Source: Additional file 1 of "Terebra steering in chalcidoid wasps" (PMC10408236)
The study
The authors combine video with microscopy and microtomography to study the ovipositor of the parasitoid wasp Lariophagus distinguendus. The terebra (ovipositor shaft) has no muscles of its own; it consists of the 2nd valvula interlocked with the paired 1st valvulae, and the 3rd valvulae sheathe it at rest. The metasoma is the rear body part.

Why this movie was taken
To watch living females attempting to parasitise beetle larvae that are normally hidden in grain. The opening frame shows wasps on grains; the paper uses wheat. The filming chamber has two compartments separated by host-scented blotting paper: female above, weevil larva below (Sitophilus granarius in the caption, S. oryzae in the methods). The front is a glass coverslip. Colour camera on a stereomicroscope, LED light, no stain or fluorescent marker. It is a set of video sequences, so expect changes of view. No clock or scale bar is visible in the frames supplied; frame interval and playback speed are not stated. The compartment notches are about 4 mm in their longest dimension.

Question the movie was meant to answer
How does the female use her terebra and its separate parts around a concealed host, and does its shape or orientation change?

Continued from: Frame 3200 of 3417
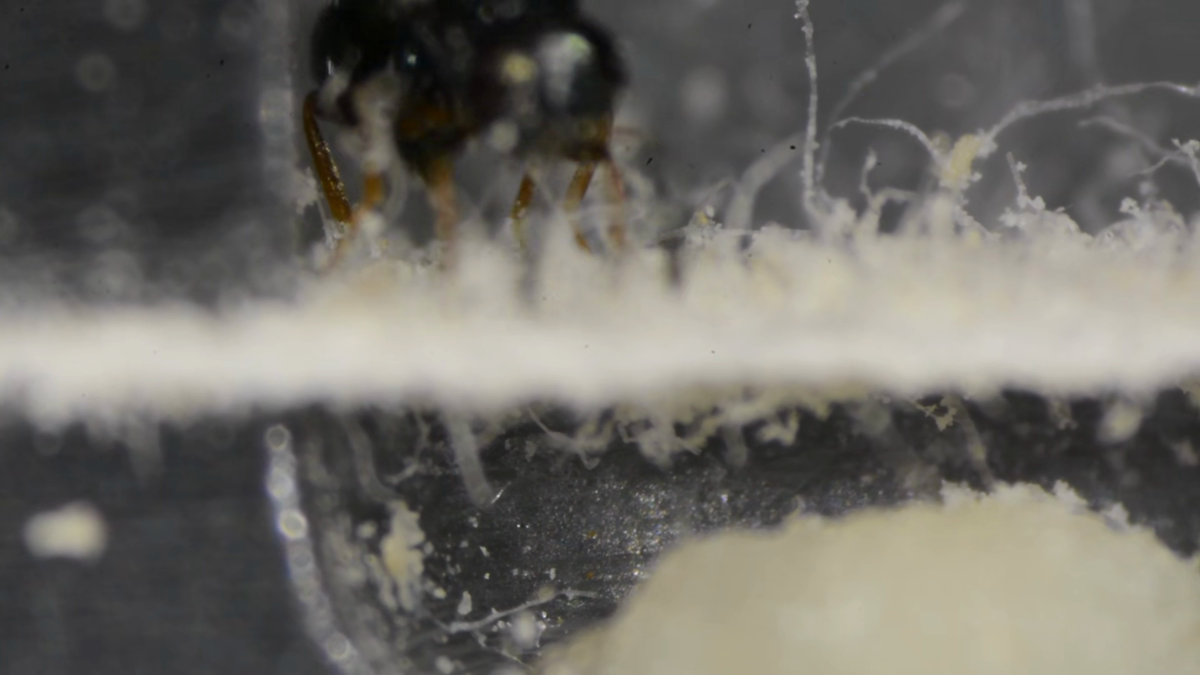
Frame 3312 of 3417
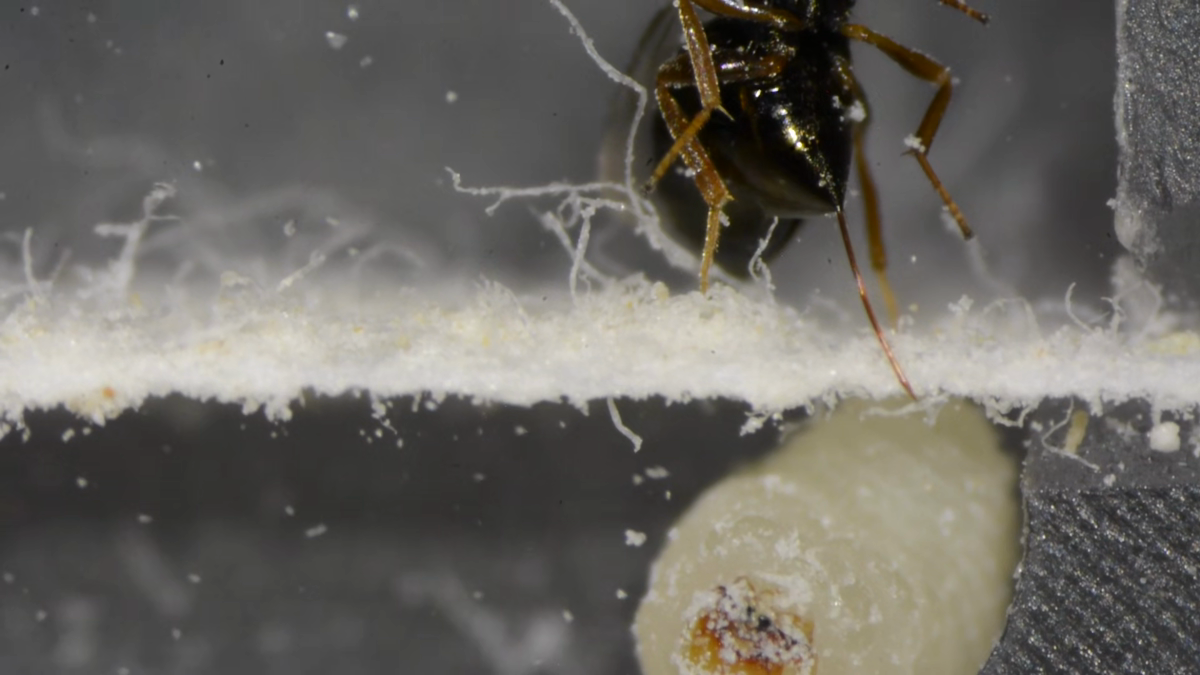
After a cut to a new sequence captioned for host search, a female clinging with her underside toward us unsheathes her terebra and pushes it through the paper's depth to the edge of the larva below. At first her metasoma hangs down with no shaft showing. The shaft then stands almost upright from a pointed mid-ventral wedge, with the metasoma's end behind it, the clearest support yet for that exit.

The tip advances steadily from the paper's upper surface to its lower edge as the wedge sinks and the exposed length changes little, so metasomal lowering supplies most of the thrust. It then stays at the lower edge; a brief jolt there moves paper and larva together and is not a stroke of the shaft. The shaft slants more and bows gently as base and tip shift apart, from side load in the fibres, sliding valvulae, or both.

The shaft shows against the paper's edge, so it may be slipping between paper and glass, not cutting. The larva keeps its pose; contact and sting are unconfirmed.

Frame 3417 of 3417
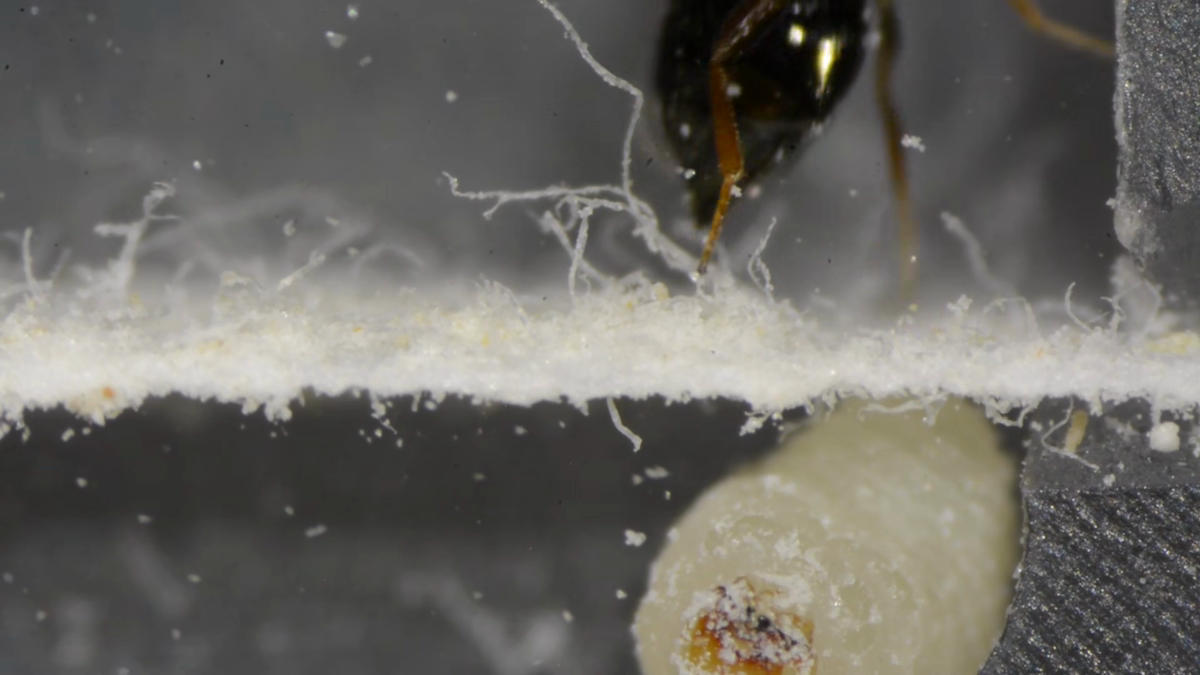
The female steers her terebra over the larva's surface, giving a clear sign that the shaft's shape changes independently of its base. Her wedge first sinks to the paper, driving the shaft past its lower edge and almost straight across the host to the larva's edge. She draws it partly back, and its distal part then alternates: it curves steeply downward, bows the opposite way toward the chamber wall, curves downward again, and ends with longer, gently bowed reaches to the larva's edge.

During these reversals her metasoma shifts only slightly and her planted leg barely moves, so tilting alone cannot explain them. Sliding the 1st valvulae against the 2nd, driven by muscles at the base, probably reverses the bend; axial rotation of a curved shaft, or pressure from host and glass, could contribute. The individual valvulae remain unresolved in this view.

The shaft stays visible in front of the larva, so she is probably probing its surface, not piercing it. She finally withdraws and repositions, with no terebra visible and her metasoma raised. The larva keeps its pose, with no egg or obvious wound, so neither sting nor paralysis is established here.

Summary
A female *Lariophagus* reaches a hidden weevil larva by driving a muscle-free shaft from its base. Body lowering and metasomal tilting probably supply thrust and aim, while sliding valvulae probably add curvature. The movie is cut and has no clock, so frame numbers mark film order, not behavioural time. She adopted a drilling posture by frame 162; between 274 and 673 she reached the larva, which moved strongly, and bent her terebra both ways over it. Repeated strokes through one hole followed (785–1457). In them a smooth blade slid beyond the toothed tip, a clear bleb formed there (897–1198), and the shaft turned to and fro on its long axis (1205–1443). She laid an egg between 1457 and 1856; it was left hanging from the paper (1919). In another sequence a larva shifted away as she bent the shaft toward it (1919–2101). She probed its front end with strong arcs while its head still moved; it became motionless late in 2479–2689. By 2976 an egg lay on the host just behind the head capsule. Later search sequences showed sweeping through empty space (3200), pushing through the paper (3312) and reversing curvature over a larva (3417). Sting and venom transfer were never directly visible; paralysis is inferred from loss of movement.

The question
Largely yes. The terebra changes orientation: it swings around one exit hole, extends, withdraws and revisits the host. It changes shape: its lower end turned through up to about 40° from its top at 274–673, with further arcs at 1919–2101, 2101–2479 and 2479–2689, and opposite bends while the metasoma moved little at 3312–3417. Its parts act separately: at 897–1198 a smooth blade, probably one or both 1st valvulae, ran several shaft widths past the toothed tip and back, three times, while attached flakes stayed put. It rotates: at 1205–1443 flakes changed sides together and returned, repeatedly. The movie does not show the sliding and the bending in one close view, so that sliding causes the bend remains inferred. Many other swings kept the shaft nearly straight, so tilting suffices for them.

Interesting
1. Both eggs left the side of the shaft, above the tip (1457–1856, 2703–2976). In a related chalcidoid, an interlock between the 1st valvulae near their apex is thought to make the egg leave between them just above it (PMC12376389), which fits. I am confident of the exit site, not the mechanism; high-speed, high-magnification video and microtomography of shafts fixed during laying could test it.

2. Each egg swelled outside to several times the shaft's width. One then stayed on the paper, the other on the host. A pliable, sticky shell could allow narrow passage and attachment to either surface. Swelling is clear, adhesion probable; measure egg volume before and after laying, and detachment force on both surfaces.

3. A clear bleb formed at the tip without an egg being laid (897–1198). It went out of sight at the host each time the blade advanced and was back on the retracted tip. It could be secretion, venom or host fluid, but a later, irregular flake makes debris or setting material possible. Confidence is low; dyeing the host's haemolymph and analysing collected blebs for venom proteins would distinguish these.

